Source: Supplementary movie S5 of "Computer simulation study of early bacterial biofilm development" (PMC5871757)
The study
The authors model early biofilm microcolonies as growing, dividing rod-shaped particles, with growth competing against passive diffusion, and compare the simulations with microscope images of the Gram-negative bacterium Pseudomonas putida.

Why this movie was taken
It is one of a set of time-lapses following individual cells of the wild type (KT2442) or a fleQ deletion mutant (MRB52), with or without dextran sulfate, a polymer that raises medium viscosity. This one shows MRB52 without dextran sulfate. fleQ encodes the master regulator of flagellar biogenesis and biofilm formation; the mutant has no flagellar motility. Cells were given five minutes to attach to the bottom of a polystyrene well, then imaged in LB medium with a 40X phase contrast objective. Single panel, no fluorescence. The numbered coloured circles and lines appear to be tracking marks for selected cells, one colour per cell; the paper does not explain them. The paper gives 10 min for the sequence; with 61 frames this suggests about 10 s per frame (inferred). No clock or scale bar is visible in the first and last frames.

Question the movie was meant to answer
How do the positions of individual mutant cells at the surface behave over time in medium without added polymer?

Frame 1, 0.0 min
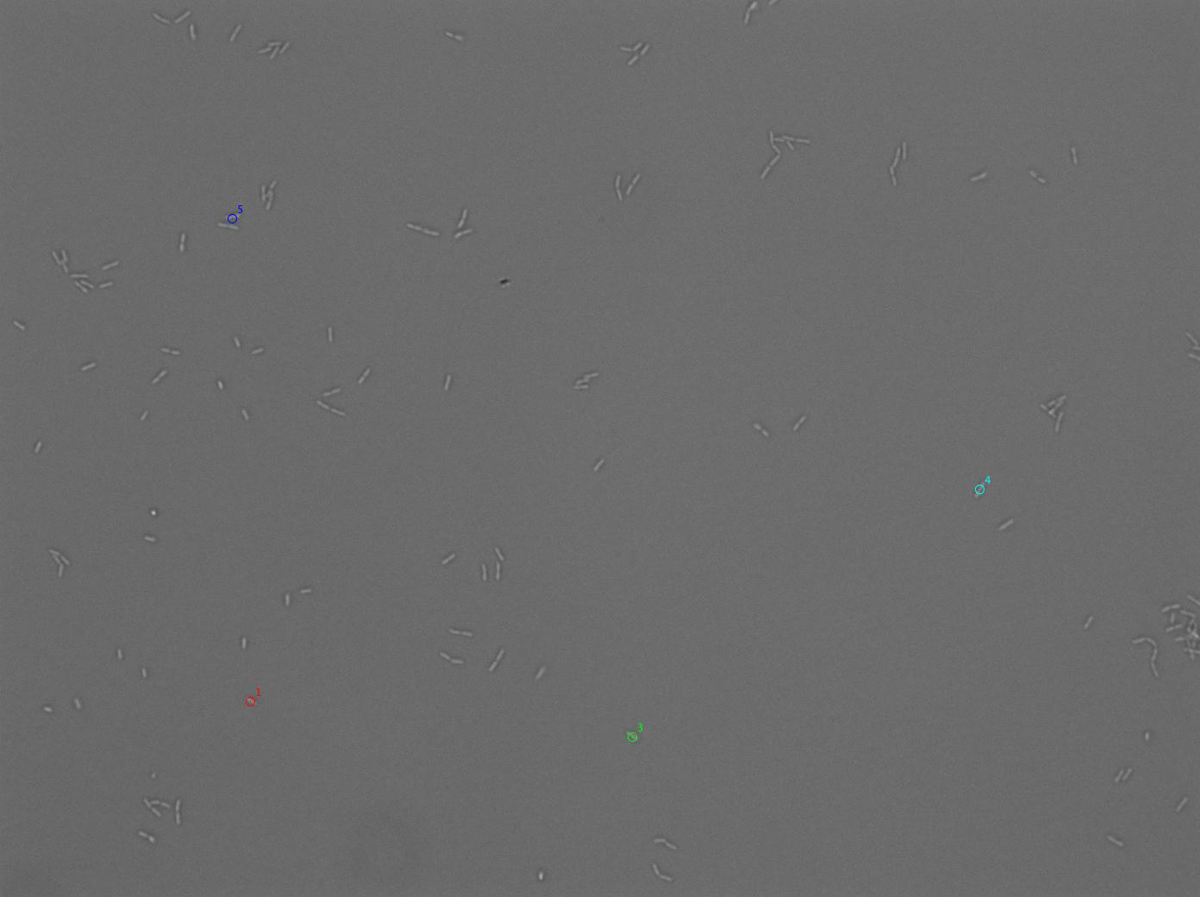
These Pseudomonas putida rods have just settled on the polystyrene floor of a well, at the stage when a biofilm is still only single cells and tiny groups. In the wild type, FleQ switches on the flagellar genes and also activates the promoter of lapA, which encodes a large surface adhesin. MRB52 cells therefore build no working flagella, and probably carry less adhesin too: in earlier work another fleQ mutant of this strain jiggled on polystyrene without sticking, while a fliG mutant, non-motile but with FleQ intact, held fast (PMC5026340). That leaves Brownian motion, medium flow and growth to shift the cells, opposed by whatever adhesion remains. The movie asks how far each cell strays under these passive forces in LB without added polymer; the dextran movies repeat the test in thicker medium.

The population is sparse, with many solitary rods, several end-to-end pairs and a few small groups, the densest at the field's edge. Pairs joined at a narrow waist are probably cells late in division or daughters not yet separated, which fits growing cells in rich medium. The groups could be sister cells that stayed together or cells that settled as clumps. Some cells look short or dot-like, perhaps because they stand tilted on one pole, a looser hold that would leave them freer to wobble. The tracked cells include isolated ones, whose movement neighbours should hardly disturb. One frame cannot show which cells are firmly attached.

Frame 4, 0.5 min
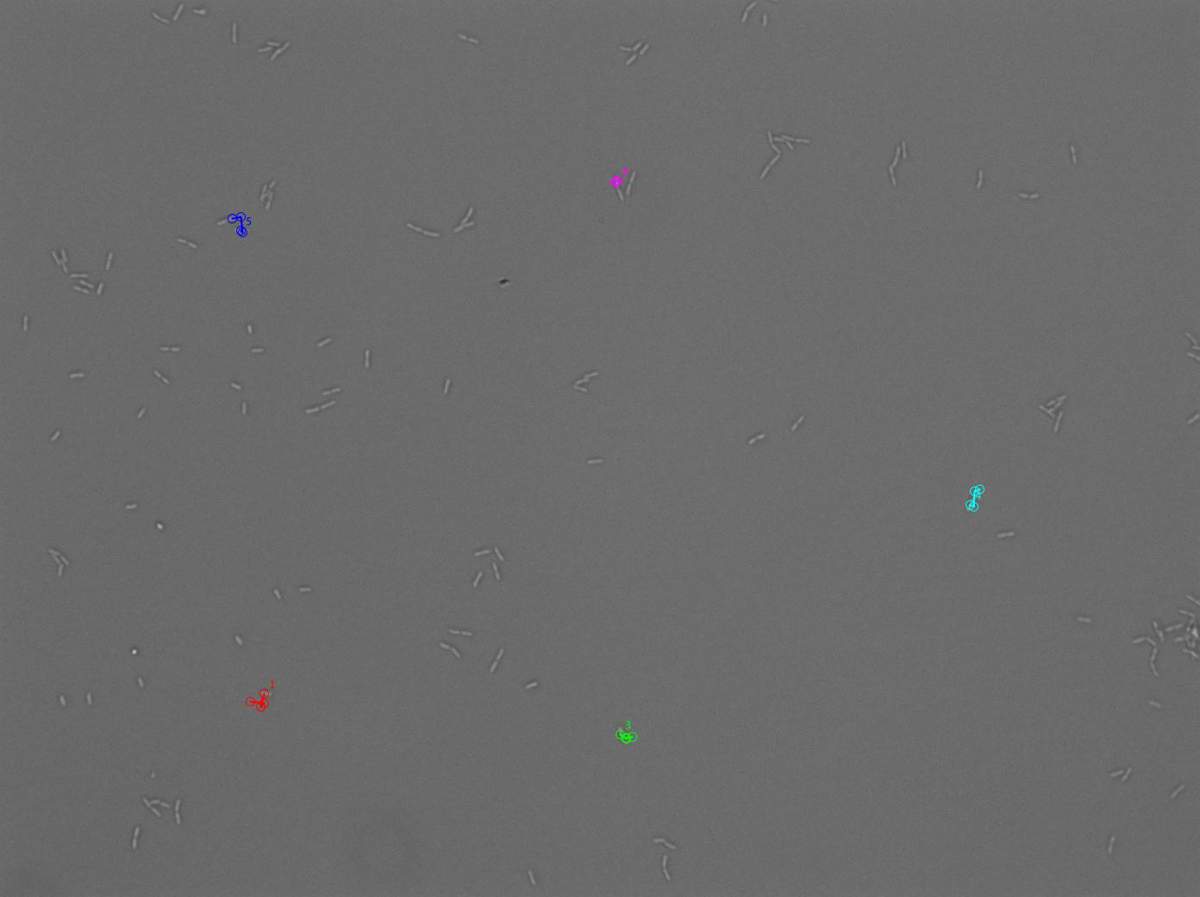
Brownian motion is turning and nudging the solitary rods while most groups barely move, so within half a minute the cells separate into loose and well-held. In the close-up, the waisted pair swings to new angles and back while the rod beside it barely turns, and the small group above keeps its branched outline. Over the first ten seconds about three in five of the separate rods and groups keep both place and angle, but fewer than half of the solitary ones do. Tracked cells step off in different directions, by up to about a cell length, which argues against a shared current or stage drift. The marked cell in a small group hardly moves. Not every group is rigid: a three-rod group left of centre is already bending.

Growth is far too slow to explain turns within ten seconds, and flagella are absent. Some cells are probably held by one point or only resting near the plastic, while groups gain drag and more adhesive contacts. The rod beside tracked cell 4 shrinks to a dot and then lies flat again at a new angle, supporting the idea that dot-like cells are tilted rods. Whether the loose cells are tethered or slowly wandering needs longer tracks.

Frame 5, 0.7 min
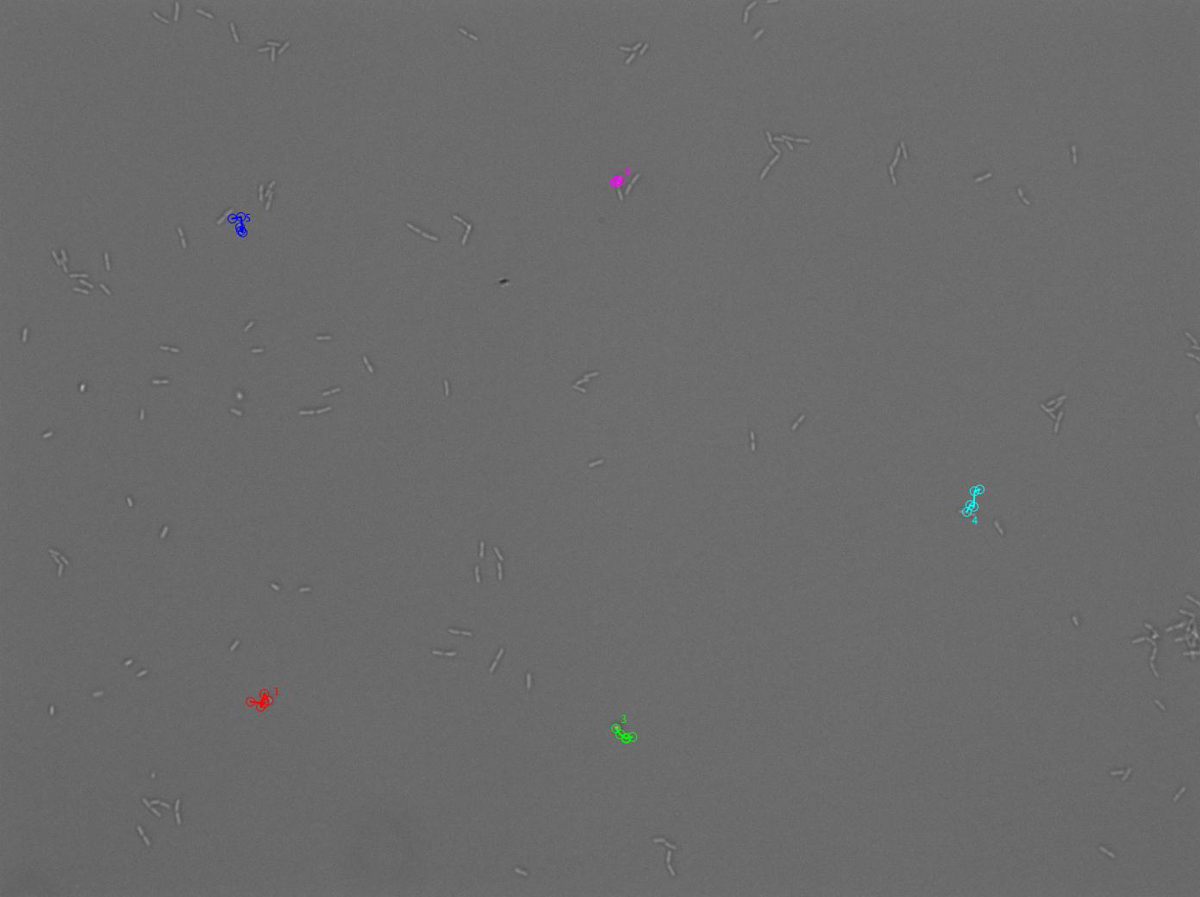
Brownian motion is turning several solitary rods sharply within ten seconds while their centres shift little. The waisted pair swings from lying obliquely to nearly upright with its midpoint displaced by about a quarter of its length, and two rods near the upper right turn as far with equally small shifts. Turning nearly in place could mean a small contact patch that acts as a swivel. One such step does not show it, though, because the pair has moved about three quarters of its length since the start and one of the two upper-right rods about a rod length. Free tumbling beside the plastic explains those two as well; the other upper-right rod, still within half a rod length of its start, is the better candidate for a pivot. The rod beside the pair keeps its angle, as if attached along its length.

Tracked cells 3 and 4 each take a short step in a different direction, extending their paths, so they may be less confined; one step cannot separate wandering from wobbling on a longer tether.

Groups are not all rigid: in a small cluster near the top, one rod has swung to make an open V, probably hinging at a pole, while the branched group keeps its shape.

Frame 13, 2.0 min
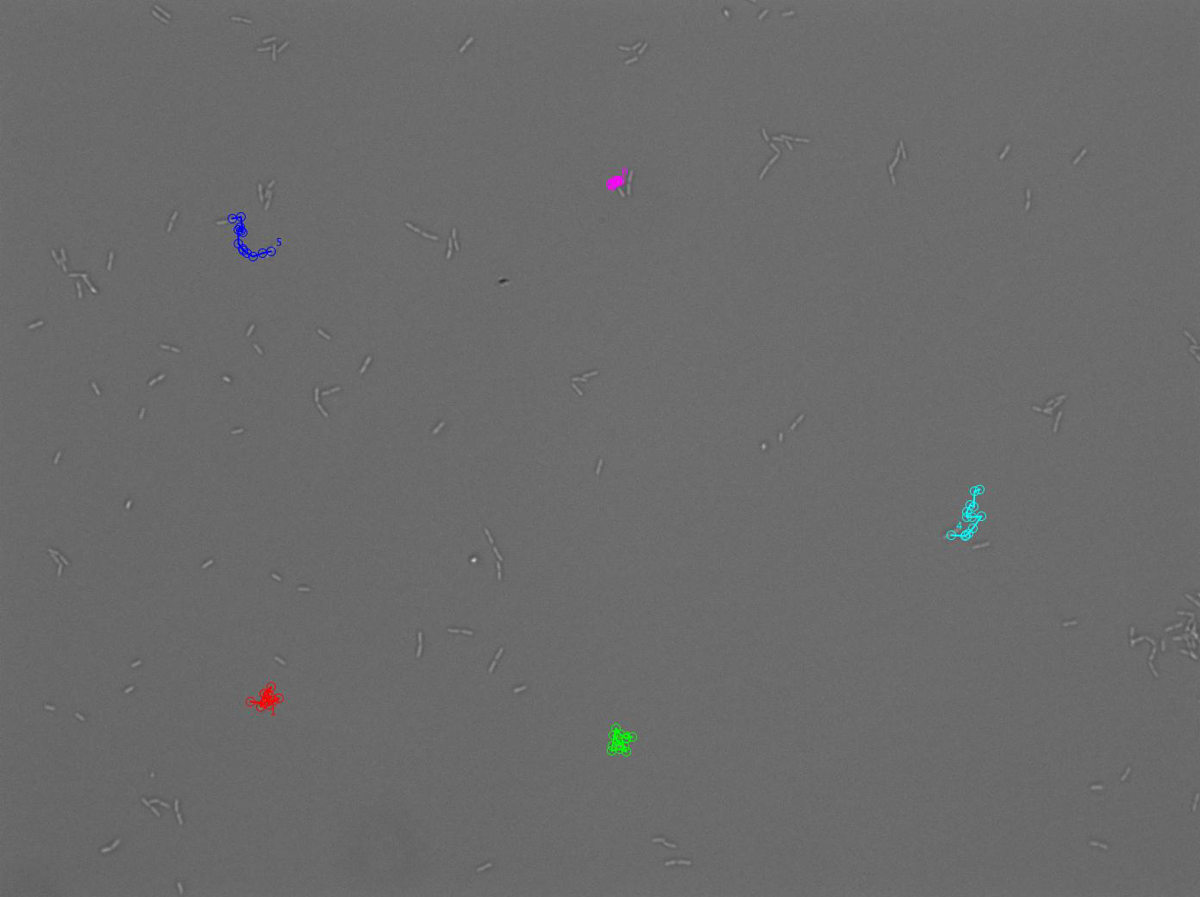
Brownian motion moves the four solitary tracked cells at much the same pace, about two thirds of a rod length in each ten seconds; what differs is whether the steps add up. Cells 4 and 5 end roughly four rod lengths from where tracking began, by winding paths in different directions, so they are probably diffusing just above the plastic with no lasting anchor. Cell 3 and the tracked cell at lower left stay within patches about two rod lengths wide. A tether would do this, but a random walk with the same steps can also stay that compact, and their equal steps argue against slower diffusion. The tracked cell in the small group barely shifts.

The waisted pair in the close-up bends at its waist and comes apart between 1.5 and 1.8 min, leaving two short, probably tilted cells. This is probably the final separation of daughters, with thermal jostling working the last envelope link, though an end-to-end contact that broke is possible. The pair first drifted about its own length toward the neighbouring rod, so no fixed swivel held it. A nearby solitary rod does keep its centre while turning repeatedly, which supports pivoting there.

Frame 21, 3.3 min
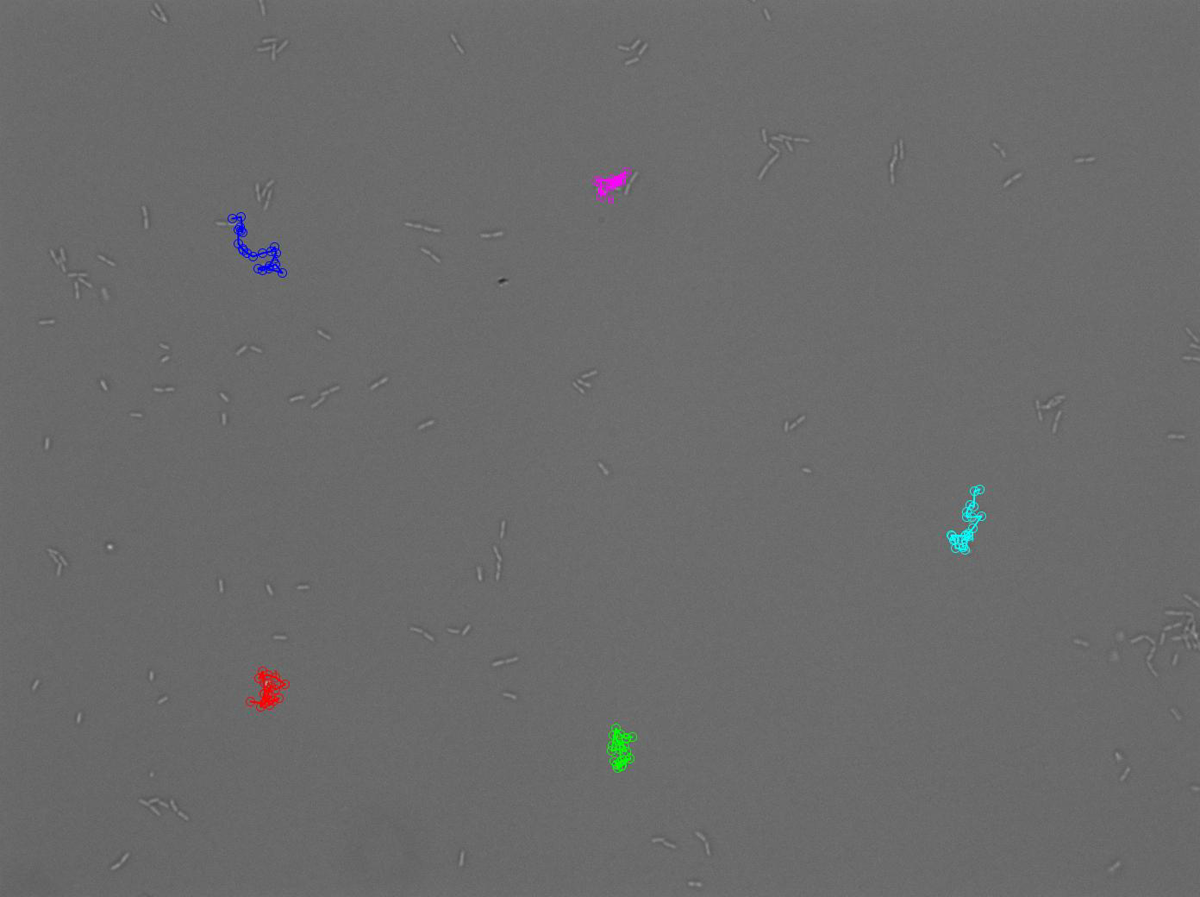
Passive jostling is now loosening cells from their neighbours and from the plastic. The tracked cell beside a companion rod, nearly still until 2.0 min, now steps away by up to about a cell length, mostly after 2.5 min, while its companion stays; its contact probably gave way. Two waisted pairs between cells 1 and 3, which had kept place and angle from the start, give way too: at about 2.8 min one begins to swing as a unit through a large angle, and by 3.0 min the other folds at its waist while one half stays put. The waist probably marks an unfinished division, and one half seems better held than the other. A three-rod group in the close-up swings from a Y into a nearly parallel bundle by 2.5 min, too fast for growth and consistent with weak, hinge-like contacts.

Cell 1, at lower left, and cell 3 have enlarged their patches, each mainly along one direction and with steps at least as long as those of cells 4 and 5. This weakens the tether reading and favours ordinary diffusion near the plastic, though a long tether remains possible. Cells 4 and 5 double back and gain little net distance, as random walks often do.

Two solitary rods in the close-up keep both place and angle throughout, probably adhering along their length, so some cells still hold to the plastic despite losing FleQ.

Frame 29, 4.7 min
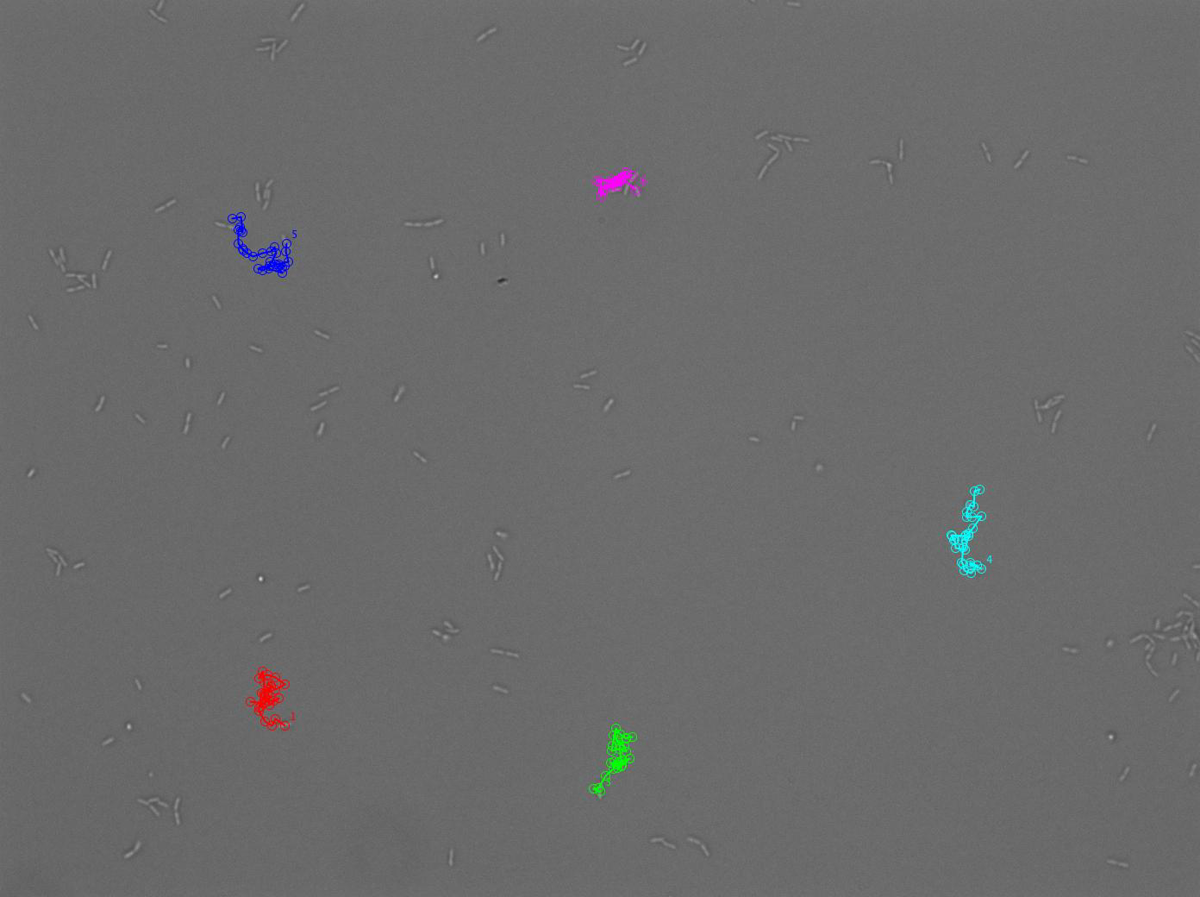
Brownian motion carries cells 1 and 3 out of the patches they had kept revisiting, so a single fixed tether is now an unlikely explanation for either. Cell 3 leaves in a few steps after 4.0 min, ending more than a cell length beyond its old range; cell 1 leaves at about the same time along a curved path. Their steps are no longer than before, so a chance run of steps in one direction is enough, though release from a weak contact is also possible. Cell 4 advances, then lingers, and cell 5 turns back the other way, which argues against one shared current.

Probable sister cells are now parting. The pair that folded at its waist comes apart by about 3.7 min, and a second folded pair, at the far left, does so by 3.8 min. In each, one cell keeps its place while the other moves off, the first staying close by and the second wandering away. Adhesion can therefore differ between two cells that were probably one until just before. Small groups bend sharply where their cells meet, as if at a hinge. Several solitary rods and a branched group keep place and angle, so firm adhesion persists in part of the population.

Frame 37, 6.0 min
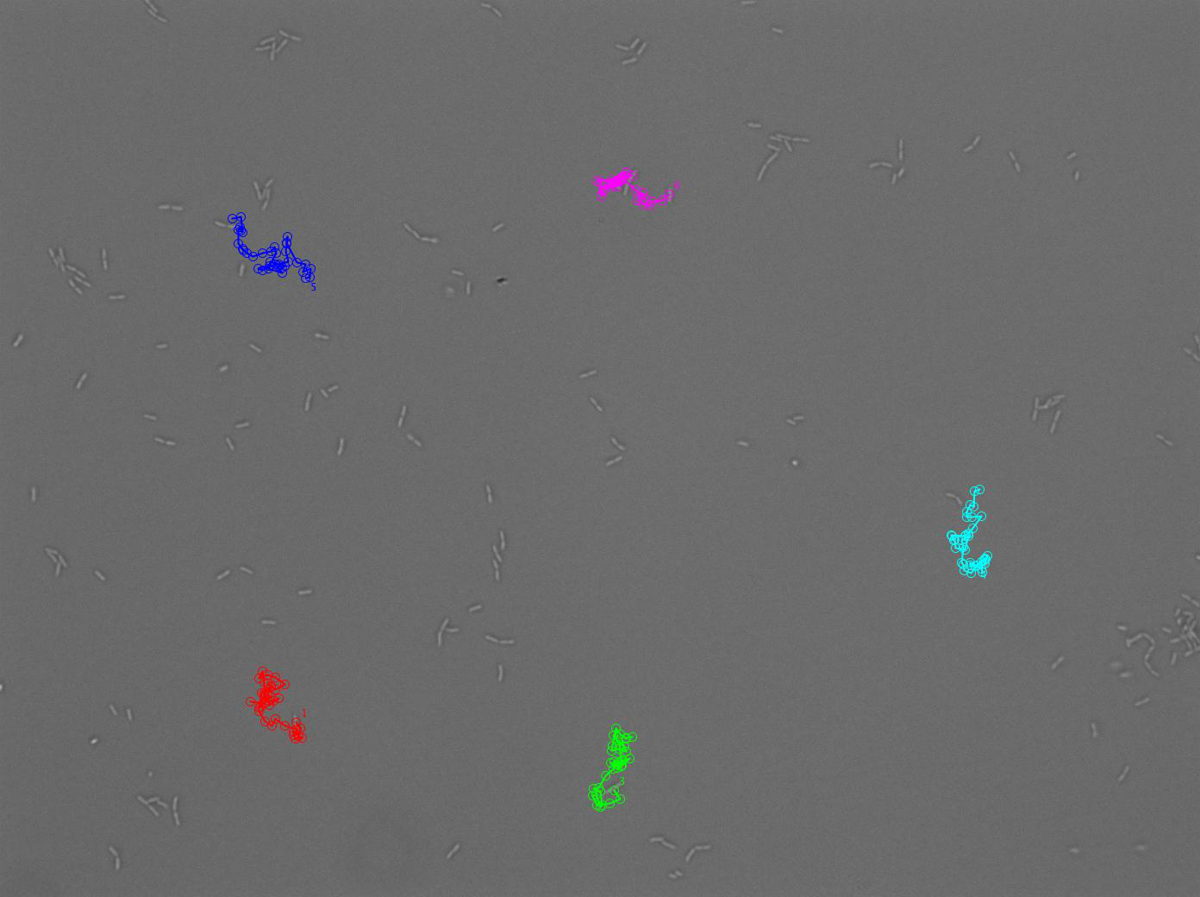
Thermal motion is now separating the tracked cell at upper middle fully from its old companion: in a run of short steps it ends about four rod lengths from where tracking began, so their contact was not durable. Cells 1 and 3 do not return to their first patches. Cell 1 settles into a new small patch after about 5.2 min, while cell 3 curves back partway. Such pauses fit plain diffusion near the plastic, perhaps with brief sticking, better than one fixed tether. Cell 4 lingers while cell 5 moves on.

Contacts between cells are flexible and often fail. In the close-up, a compact cluster unfolds and by 5.8 min has lost a short cell, while a three-rod bundle swings into an end-to-end row. A single rod comes against a bent pair around 5.2 min, then lies apart, so that encounter did not hold. Several solitary rods left of centre keep place and angle, so adhesion still differs between cells.

Growth is slower but now measurable: the four rods of a held group near the top edge are about a fifth longer than at the start.

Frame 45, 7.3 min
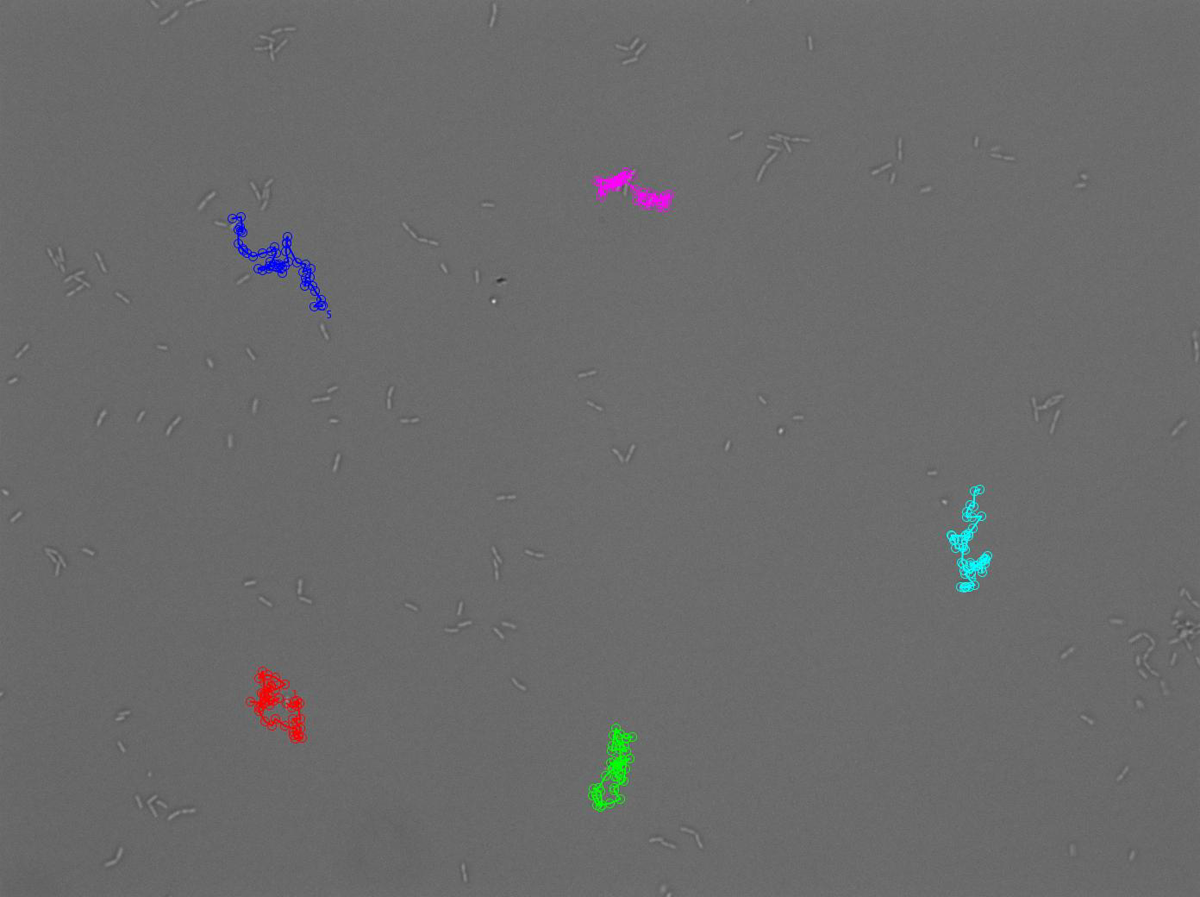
Brownian motion is bringing some wanderers back over ground they had left, as expected of cells moving by diffusion alone. Cell 3 comes back to the edge of its first patch and cell 1 turns back beside its own, so their departures were not one-way. The tracked cell at upper middle doubles back along its recent path but does not rejoin its old companion. Cells 4 and 5 extend their ranges, cell 5 mostly in one direction; the others' reversals argue that chance, rather than a shared current, produced that run.

Pairs keep coming apart. A jointed pair in the unfolding cluster breaks by about 6.5 min, and the pair that began swinging at 2.8 min splits into two short rods by about 6.8 min, probably as daughters finish separating. New encounters are often brief: two rods lie side by side at 6.2 min and are apart by 6.5 min, while two others meet end to end by 7.2 min and still touch at 7.3 min.

About four in five solitary rods now move or turn within a minute. A small branched group and two rods near the field's centre barely change, probably held by broader or stronger contacts.

